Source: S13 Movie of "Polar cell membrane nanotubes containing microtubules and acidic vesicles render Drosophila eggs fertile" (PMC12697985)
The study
The authors use fly genetics, live imaging and immunostaining to study how the micropyle, the sperm entry channel in the eggshell, forms. Two polar cells, at the centre of the border cell cluster, extend a thin protrusion towards the oocyte late in oogenesis.

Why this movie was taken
It is part of the live imaging of lysosomes in polar cells without a knockdown. It shows a cultured early stage 13 egg chamber, genotype upd-Gal4; UAS LAMP1-GFP; UAS mCD8-RFP. The upd-Gal4 driver is specific to polar cells. Green is LAMP1-GFP, a lysosome marker; mCD8-RFP labels polar cell membranes, but no red is visible in the two frames checked. Single panel, confocal, 100x. The methods give 1.5 min between images; the caption gives 1 hour in total, but 29 frames at that interval would cover about 42 min, so the exact timing is unsure. No clock is printed. Scale bar 20 µm.

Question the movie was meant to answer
Where is the LAMP1-GFP signal in the polar cells, and does its position change over time?

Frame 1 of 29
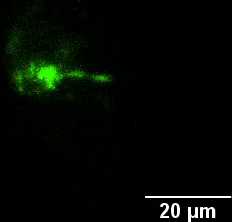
The two polar cells sit at the centre of the border cell cluster, which has migrated to the front of the oocyte. Late in oogenesis they send a thin joint process toward the oocyte while the surrounding border cells and neighbouring follicle cells lay down eggshell. From other work, paired cytoplasmic projections of this cluster act as a mould for the micropylar canal and are later withdrawn [PMC5067561]. LAMP1 is a glycoprotein of lysosome and late endosome membranes, so LAMP1-GFP, driven only in polar cells, asks whether these degradative organelles stay in the cell body or enter the process. If they reach its tip, they could perhaps release enzymes there or recycle membrane, but that is a guess at this point.

At this early stage 13 start, the polar cells already have a process and lysosomes are already in it. Most LAMP1-GFP is packed into a mass about 5 µm wide in the cell body, next to the base of the process, with weaker patches on the far side. Two elongated stretches, separated by a dim gap, lie along a line reaching about 12 µm from the body, probably clustered or tubular lysosomes. The paper's wider view of this same recording adds the membrane marker and transmitted light: visible mCD8-RFP ends within about 0.5 µm of the farthest LAMP1-GFP, so lysosomes reach at least close to the tip, although a very thin tip could be too dim to see. The gap lies where the process enters the narrow end of a dark-walled funnel, probably forming eggshell, and the farther stretch lies inside it, about 6 µm short of what looks like the oocyte border.

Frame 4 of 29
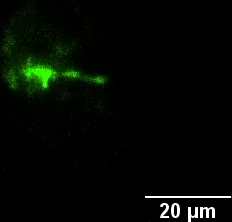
The polar cells rearrange the lysosome pool in their bodies while keeping lysosomes in the process. Over three intervals, probably 4 to 6 min, the rounded LAMP1-GFP mass spreads away from the process base and merges with a patch behind it, forming a band about 7 µm long with a narrow side limb. This change builds up across successive frames, so it is probably real movement of clustered lysosomes, perhaps along microtubules and around the nuclei. Slight tilting or focal drift of the cells could add to it.

In the process, the two LAMP1-GFP stretches persist, and faint signal now bridges part of the gap between them, which suggests that lysosomes occupy one continuous process. The farthest signal stays about the same distance from the body mass: both shift roughly 1 µm together, as expected if the whole cluster moves in culture. So there is no clear net delivery toward the oocyte and no measurable extension yet.

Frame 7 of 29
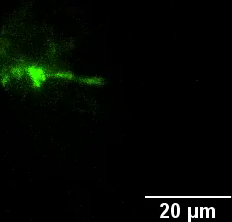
The polar cells now carry lysosomes along more of their process, and the process itself is lengthening a little as the cell bodies move away from its outer part. Over another three intervals, the front of the body mass and the nearer lysosome group move back by nearly 2 µm, while the farthest LAMP1-GFP retreats about 0.9 µm. The span from mass to farthest signal therefore grows from about 12 to 13 µm. In the wider view of the same recording, the eggshell funnel and the oocyte border also retreat about 1 µm, so the far end keeps its place in the funnel and does not advance on the oocyte. The visible end of mCD8-RFP stays level with the farthest LAMP1-GFP, which argues against lysosomes merely advancing inside a process of fixed length. Whether the recession of the bodies stretches the process or the polar cells add length to it cannot be told. Both stretches in the process lengthen and become more even, consistent with lysosomes spreading along it, though a dim gap remains.

In the bodies, the band contracts to a compact mass about 4 µm wide at the process base, leaving a dimmer patch behind. The merger noted earlier was therefore temporary, through lysosome regrouping or a changing focal plane.

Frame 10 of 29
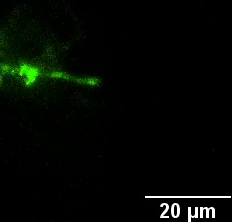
The polar cells keep lysosomes stretched along their process, and the process goes on lengthening at about the same pace. Over three more intervals the front of the body mass retreats about 1.9 µm and the farthest LAMP1-GFP a little under 1 µm, so the span reaches roughly 14 µm. In the wider view of the same recording, the eggshell funnel and oocyte border again retreat with the far end, so the added length comes from the bodies receding, not from the tip approaching the oocyte. Some of the change could still reflect lysosomes regrouping in the body mass.

Lysosomes redistribute inside the process. The dim gap between its two stretches fills slightly with weak signal, supporting one continuous process, while the thin link at the base fades and leaves about 3 µm of low signal beside the body mass. The farthest stretch is brightest near its end in the last two frames of the interval. The membrane marker does not brighten there, so this is probably a local lysosome accumulation and not the tip coming into focus. No packet visibly leaves the body mass, so the lysosomes already in the process may be spreading along it.

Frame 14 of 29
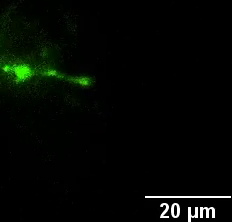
The polar cells now hold a lasting lysosome accumulation at the far end of their LAMP1-GFP-filled process. The bright end described in the last note persists through four more intervals and becomes a more compact, rounded swelling about 2 µm across, joined to the nearer cluster by a thinner strand. LAMP1-GFP at its core rises by about a fifth while the membrane marker, seen in the wider view of the same recording, hardly changes, so a widening tip or one bending into focus is less likely than lysosomes gathering. They may be retained there, where microtubule tracks could end. This places degradative organelles inside the eggshell funnel, about 6 µm short of what looks like the oocyte border, but no release is visible.

The lengthening slows to about 0.5 µm, near measurement error. The body mass, both process clusters and the faint patch beside them all move back by about 1 to 2 µm, and so does the funnel, so the shift is mostly tissue drift and the span is about 14.5 µm. In the bodies, the forked mass rounds up, while its link to the patch behind comes and goes, consistent with continued local regrouping.

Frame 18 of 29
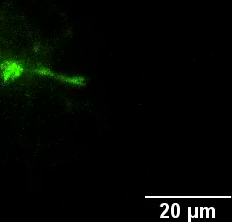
The polar cells keep a steady lysosome population along the process, with no net delivery from the bodies. Over four more intervals the body mass, both process clusters and the faint patch beside them all move back about 2 µm together. The span to the farthest LAMP1-GFP stays near 14.5 µm, so this is tissue drift, with no measurable growth or retraction of the process.

Lysosomes at the far end are retained but not fixed in one packet: the rounded swelling loosens, briefly tightens, then ends as a stretch about 3 to 4 µm long. The shape described in the last note was therefore transient, through local shuffling or slight focus change, although the accumulation itself lasts. The dim stretch at the process base also persists, which weakens the idea of steady export.

In the bodies, the rear patch joins the main mass, probably more local regrouping. Drift is now carrying the rear of the bodies out of view, so their total lysosome pool can no longer be judged.

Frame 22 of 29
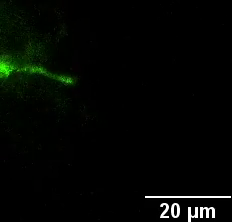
The polar cells now have LAMP1-GFP along nearly the whole process, from the cell bodies to the far end, after a sharp rearrangement of the far population. Lysosomes there first spread into a tapering stretch about 5 µm long, then form a compact bright spot about 1 µm across, roughly 4 µm behind the end. One frame later the spot is gone and the far part has lost about a fifth of its LAMP1-GFP, while its membrane marker, seen in the wider view of the same recording, stays level. Lysosomes therefore probably moved out of the far part or dispersed; loss of focus alone should have dimmed both markers.

In that same frame the dim stretch at the process base fills with weak signal, and the inner half of the process gains some. The membrane marker at the base barely changes, so lysosomes are probably moving in, either back from the far part or forward from the bodies; the movie cannot tell which.

The bodies and the far end both move back about 2 µm, so the length of the process shows no lasting growth. The outer part bends further, by about 7 degrees, at the point where it enters the eggshell funnel. Much of the body pool is now out of view.

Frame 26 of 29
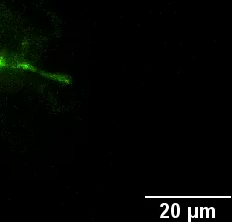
The polar cells separate the lysosomes in their process into two groups again, on either side of the funnel neck. The nearer cluster becomes more compact and moves back 2 to 3 µm, partly with the drift of the cells, while the far population spreads over about 6 µm. The link between them nearly vanishes midway, then returns weakly. The separation lies where the process enters the eggshell funnel, so a narrow neck could limit passage, though that is a guess. Signal at the base peaks midway, at the moment the link is weakest, and then fades, so lysosomes may have shifted toward the bodies for a short time; the membrane marker at the base brightens as well, so focus may contribute. There is no sustained export from the bodies.

The process does not lengthen clearly. The far end moves back about 1 to 1.5 µm and the front of the bodies about 1.6 µm. In the wider view of the same recording, the funnel and oocyte border retreat by a similar amount, so nearly everything along the axis moves together. The bodies also slip about 1 µm sideways, more than the far end, which tilts the line from bodies to tip. Here the bodies are largely out of view, although the wider view shows their lysosome pool still in place.

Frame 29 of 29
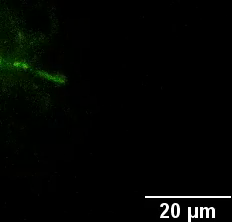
The polar cells end the movie with lysosomes still held in the process as two groups, one nearer the bodies and one at the far end. Over three intervals both groups move back about 1 µm and stay roughly 10 to 11 µm apart from the near group's centre to the far end. The bodies, the eggshell funnel and the oocyte border, seen in the wider view of the same recording, shift by similar amounts, so the process neither lengthens nor retracts measurably.

The dim gap between the groups keeps about the same low signal, while the far population becomes a more even stretch about 6 to 7 µm long. The nearer part and the base fade, but the membrane marker fades there too, so focus or bleaching contributes and loss of lysosomes is not shown. The bodies have almost left this view, so supply from them cannot be judged here; the wider view shows that they still hold the largest LAMP1-GFP pool.

Overall, LAMP1-GFP occupies both the bodies and the process throughout, and a mobile population persists at the far end, inside the funnel. Enzyme release there remains untested by this marker.

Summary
The two polar cells share a thin process toward the oocyte, which from other work moulds the sperm channel in the eggshell [PMC5067561]. LAMP1-GFP shows their lysosomes in both the cell bodies and this process from the first frame. Times are uncertain: frame 29 is about 42 min at 1.5 min per frame, or 60 min by the caption. The paper's S12 Movie is a wider view of this same recording, with the membrane marker and transmitted light, and it keeps the bodies in sight. By frame 10 (about 14 or 19 min), the span from the main body pool to the farthest signal grew from about 12 to 14 µm, then more slowly to nearly 16 µm by the end. The bodies receded about 14 µm, the far end about 11 µm, and the eggshell funnel and oocyte border about 9 to 10 µm. The added length therefore comes from the bodies moving away, and the tip does not approach the oocyte. Inside the process, lysosomes gathered at the far end by frame 14 (about 20 or 28 min), formed a compact spot in frame 21 that was gone in frame 22, when the line was nearly continuous (about 32 or 45 min), and ended in two groups. No packet was followed out of the bodies.

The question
The movie answers this partly. The location is clear: LAMP1-GFP is concentrated in the polar cell bodies and also fills much of the process, as frames 1, 7 and 14 show best. The visible end of the membrane marker in S12 lies within about 0.5 µm of the farthest LAMP1-GFP, so lysosomes reach at least close to the tip; a very thin, dim tip is not excluded. In S18 Movie, a late stage 13 chamber expressing dominant-negative Bsk, LAMP1-GFP stays almost wholly in the bodies, so filling of the process is not inevitable. The position of LAMP1-GFP does change, mainly by redistribution inside the process: a rounded accumulation at the far end in frame 14, an almost continuous line in frame 22, and two separated groups in frame 29. Signal persists at the far end throughout. Sustained transport from bodies to tip is not shown, because single organelles cannot be followed at this interval.

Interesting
First, the gap between the two lysosome groups stays where the process enters the funnel's narrow end, while the whole structure moves by more than 10 µm. The neck could hinder lysosome passage, or organise microtubules differently on either side. Confidence is moderate for the position and low for the cause; imaging microtubules and membrane with LAMP1-GFP in z-stacks would test it.

Second, the process lengthens as the bodies recede from the funnel, and its outer part bends at the neck, mostly by frame 22, while the funnel wall itself turns by a similar angle over the movie. The outer part may be held by the funnel and be pulled out passively. Confidence is moderate that the far end moves nearly with the funnel, low for attachment; laser cutting of the process at its base would test tension.

Third, LAMP1-GFP in the far part rises by roughly a third between frames 8 and 21 while the membrane marker there slowly dims, then falls by about a fifth in one interval. This could be accumulation followed by return toward the bodies, or dispersal or fusion of lysosomes. The change is well supported, the mechanism is not; photoconverting lysosomes at the far end with faster imaging would separate these.

